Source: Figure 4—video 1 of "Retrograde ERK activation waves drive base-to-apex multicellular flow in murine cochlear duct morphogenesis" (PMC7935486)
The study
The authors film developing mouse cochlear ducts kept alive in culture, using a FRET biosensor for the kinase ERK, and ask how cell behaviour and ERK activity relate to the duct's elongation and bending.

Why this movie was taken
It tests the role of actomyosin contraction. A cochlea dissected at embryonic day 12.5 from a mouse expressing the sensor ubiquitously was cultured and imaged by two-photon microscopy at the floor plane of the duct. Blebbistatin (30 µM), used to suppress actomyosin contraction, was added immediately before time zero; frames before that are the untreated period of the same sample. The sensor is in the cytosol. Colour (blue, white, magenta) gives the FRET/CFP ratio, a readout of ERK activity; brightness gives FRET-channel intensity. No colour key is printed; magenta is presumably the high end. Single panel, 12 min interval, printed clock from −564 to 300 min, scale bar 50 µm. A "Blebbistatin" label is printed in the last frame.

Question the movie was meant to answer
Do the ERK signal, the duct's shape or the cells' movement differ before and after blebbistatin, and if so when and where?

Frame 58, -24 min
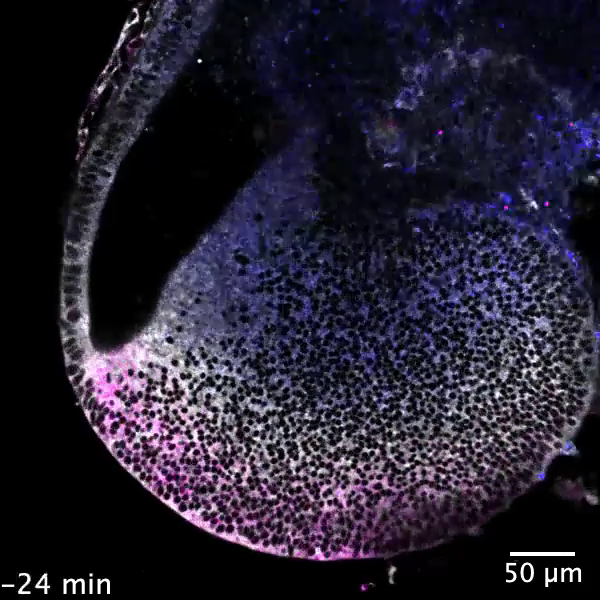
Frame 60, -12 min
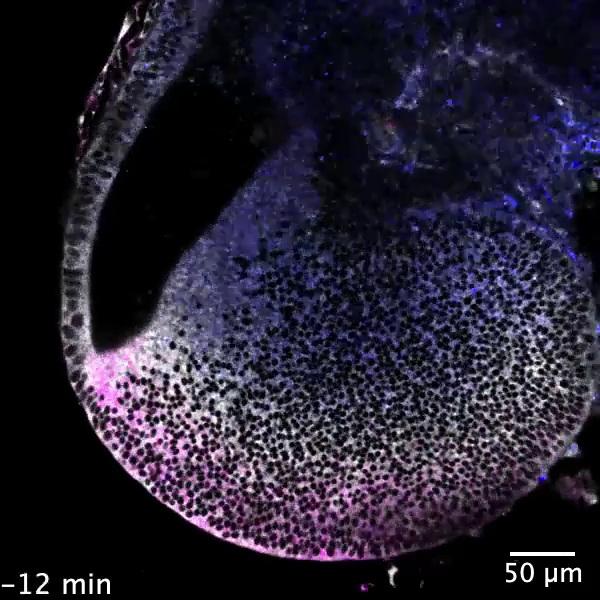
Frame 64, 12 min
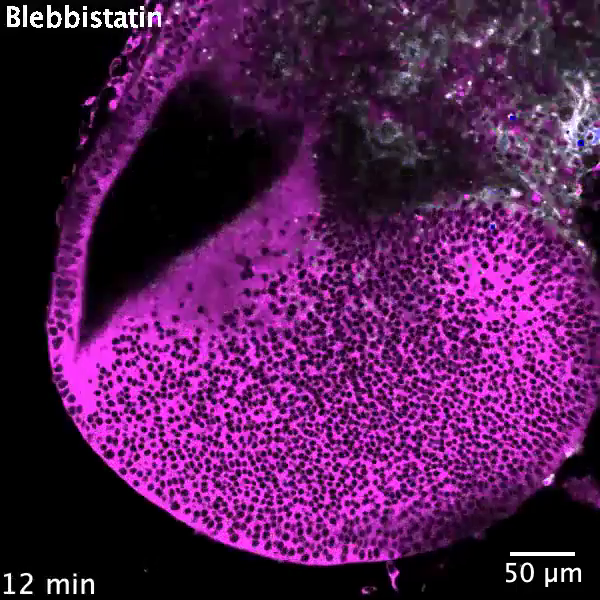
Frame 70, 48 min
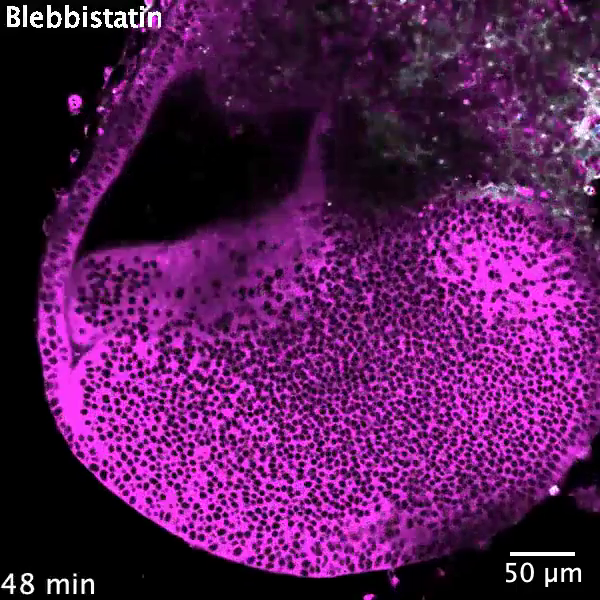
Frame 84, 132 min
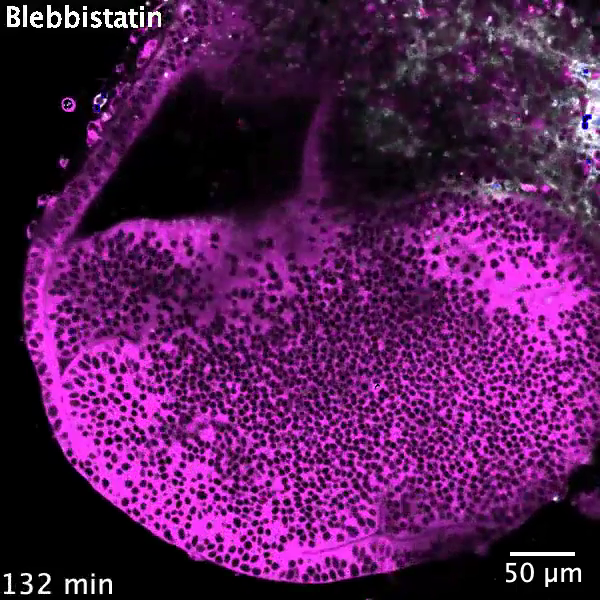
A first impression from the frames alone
The ERK readout rises strongly in epithelium but not uniformly in mesenchyme, which a simple additive drug-fluorescence artefact does not easily explain. Seen: between -12 and 12 min the epithelial ratio goes from regional to near the display maximum, and it stays there. Parts of the mesenchyme bright enough to judge remain intermediate through 300 min. Nuclei stay dark, and so do the lumen and medium. Inference: uniform added fluorescence should distort the ratio most where the sensor is dim and should fill nuclear holes or medium, which is not what is seen. Selective drug uptake by epithelium, or accumulation in membranes, could still mimic it. Established: blebbistatin fluoresces and can be phototoxic under short-wavelength excitation, so light-induced stress could activate ERK independently of tension. An epithelium-specific ERK response to lost tension would be the interesting reading: contraction would normally hold ERK down, not only activate it.

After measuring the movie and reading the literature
Blebbistatin colour jump also reaches the mesenchyme
In this one movie the ERK sensor's colour jumps after blebbistatin in both epithelium and mesenchyme, and more in dim than in bright pixels, a pattern that added light or a background error would give, so an epithelium-specific ERK response cannot be shown.

The cause of the colour jump cannot be tested with this material: there are no raw channels, no drug on sensor-free tissue and no blebbistatin with a MEK inhibitor. What can be tested is the first reader's argument that additive light does not fit, and it does not hold.

The jump is real, in the one blebbistatin movie available. Between -12 and 0 min the floor-centre ratio goes from 0.78 to 1.30 and then reaches the display limit. Nothing similar occurs before the drug, in the untreated movie or on adding cyclopamine.

The mesenchyme responds as well, in three of three regions measured, rising 2.0-2.5-fold by 36 min. The epithelium is clipped, so its fold change cannot be called larger. What stayed intermediate was the brightest mesenchyme: at 12 min the ratio falls across all five brightness bins, 1.40 to 1.10, where it had been flat. Judging only areas bright enough to judge chose the pixels that added light disturbs least. At equal brightness epithelium does read higher, so a difference of degree survives.

The reader expected added fluorescence to distort dim pixels most and said this is not seen. It is. In small windows free of heavy clipping, dim pixels read higher than bright ones after the drug in 27 of 27 floor windows (0 min) and 45 of 51 mesenchymal windows (12 min); in the same windows beforehand the counts were 0 and 2. A simulated proportional FRET change does not reverse the relation; added FRET-channel light does, and over-subtracting the CFP background does so partly. Dark medium is no defence, because background was subtracted, and nuclei are dark only relatively.

Several measurements point the other way. Only 25 of 66 mesenchymal windows were negative at 0 min. Most floor windows are too clipped to use. Mesenchymal gains grow with sensor brightness, and reconstructed CFP falls there. In the floor, CFP seems unchanged, but a modest display offset would turn this into the fall that true FRET predicts, so I dropped it as evidence. Uneven cell responses or haze from other depths could also reverse the relation.

I favour a mixture: some ERK activation plus a treatment-linked optical or background contribution, with drug fluorescence a plausible but unproven source. Blebbistatin is fluorescent and was used above its solubility, though its emission under 840 nm two-photon light was not found.

The paper reports the jump as ERK activation and shows it in Figure 4A, with only flow quantified. I found no drug-fluorescence control in the passages read. The result is a caution about one panel, not a new epithelial response.

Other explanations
1. Genuine ERK activation in all tissues from relaxed or stretched cells (authors' reading), as near-sole cause: about 30%. For: immediate duct extension, falling mesenchymal CFP, and CFP fall in floor if the display has an offset. Against: the reversed brightness-ratio relation in 27 of 27 floor and 45 of 51 mesenchymal windows. It could survive if low-sensor cells respond more, or if dim nuclear holes carry haze from cells that responded earlier; neither was tested.
2. Epithelium-specific ERK response to lost tension (first reader): about 4%. For: epithelium higher at matched brightness. Against: 3 of 3 mesenchyme regions rise 2.0-2.5-fold; epithelium is clipped; uptake may differ by tissue.
3. Uniform additive light only: about 10%. For: reversal. Against: non-uniform gains, falling mesenchymal CFP, only 25 of 66 mesenchymal windows negative at 0 min.
4. Altered background subtraction (drug in medium): about 15% as the main cause. For: over-subtracted CFP partly reproduces the reversal. Not separable, as medium displays as zero.
5. Focus, depth or gain change: scales both channels, so cannot make the ratio jump alone; may add brightness.
6. Blebbistatin phototoxicity raising ERK: about 5% as initiator. Phototoxic below 500 nm; but the jump is in the first frame after addition. Untested here.

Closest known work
Nearest: PMC7935486 (source, opened in passages): the same jump, read as ERK activation. Left as new: only that mesenchyme rises too and that the brightness-ratio relation reverses, a technical caution. PMC4886532 (opened in passages; Varkuti 2016): blebbistatin is fluorescent (peak 410 nm, excited at 350 nm), phototoxic below 500 nm, poorly soluble above 10 uM, aggregates disturb GFP imaging. Same hazard; no FRET sensor and no 840 nm two-photon spectrum, so emission in the 520-560 nm band here is not established. PMC8484915 (opened in passages): repeats the fluorescence warning; no ERK. PMC3926607 (opened in passages): donor falls as acceptor rises in FRET; no blebbistatin. PMC6277225 (opened in passages): two-photon ERK FRET, autofluorescent cells masked; no blebbistatin. PMC6387119 (opened in passages): ERK waves and actomyosin; no blebbistatin passage found. PMC11364422 (search entry only): curvature-dependent ERK in lung.

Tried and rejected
Drift or bleaching: pre-drug steps are small and the 58-60 registration control is near identity. Addition artefact: absent with cyclopamine. Pixel-registered additive versus proportional fits: lateral floor looks additive (slope 0.99, offset +55, near saturation), floor centre and right mesenchyme mostly proportional (1.67x+10; 1.33x-2), so neither pure model fits. CFP reconstruction as proof of drug light: rejected, depends on the unknown display offset. Natural ERK waves as a brightness calibration: too few large steps (21 of 1,254 window steps), uninformative. Negative brightness-ratio relation alone: not diagnostic, since 21 of 88 floor windows had it before the drug and the cyclopamine lateral region has it throughout; only the change counts. A common-ceiling FRET simulation was uninformative because it gave no ratio spread. A check failed on an import.

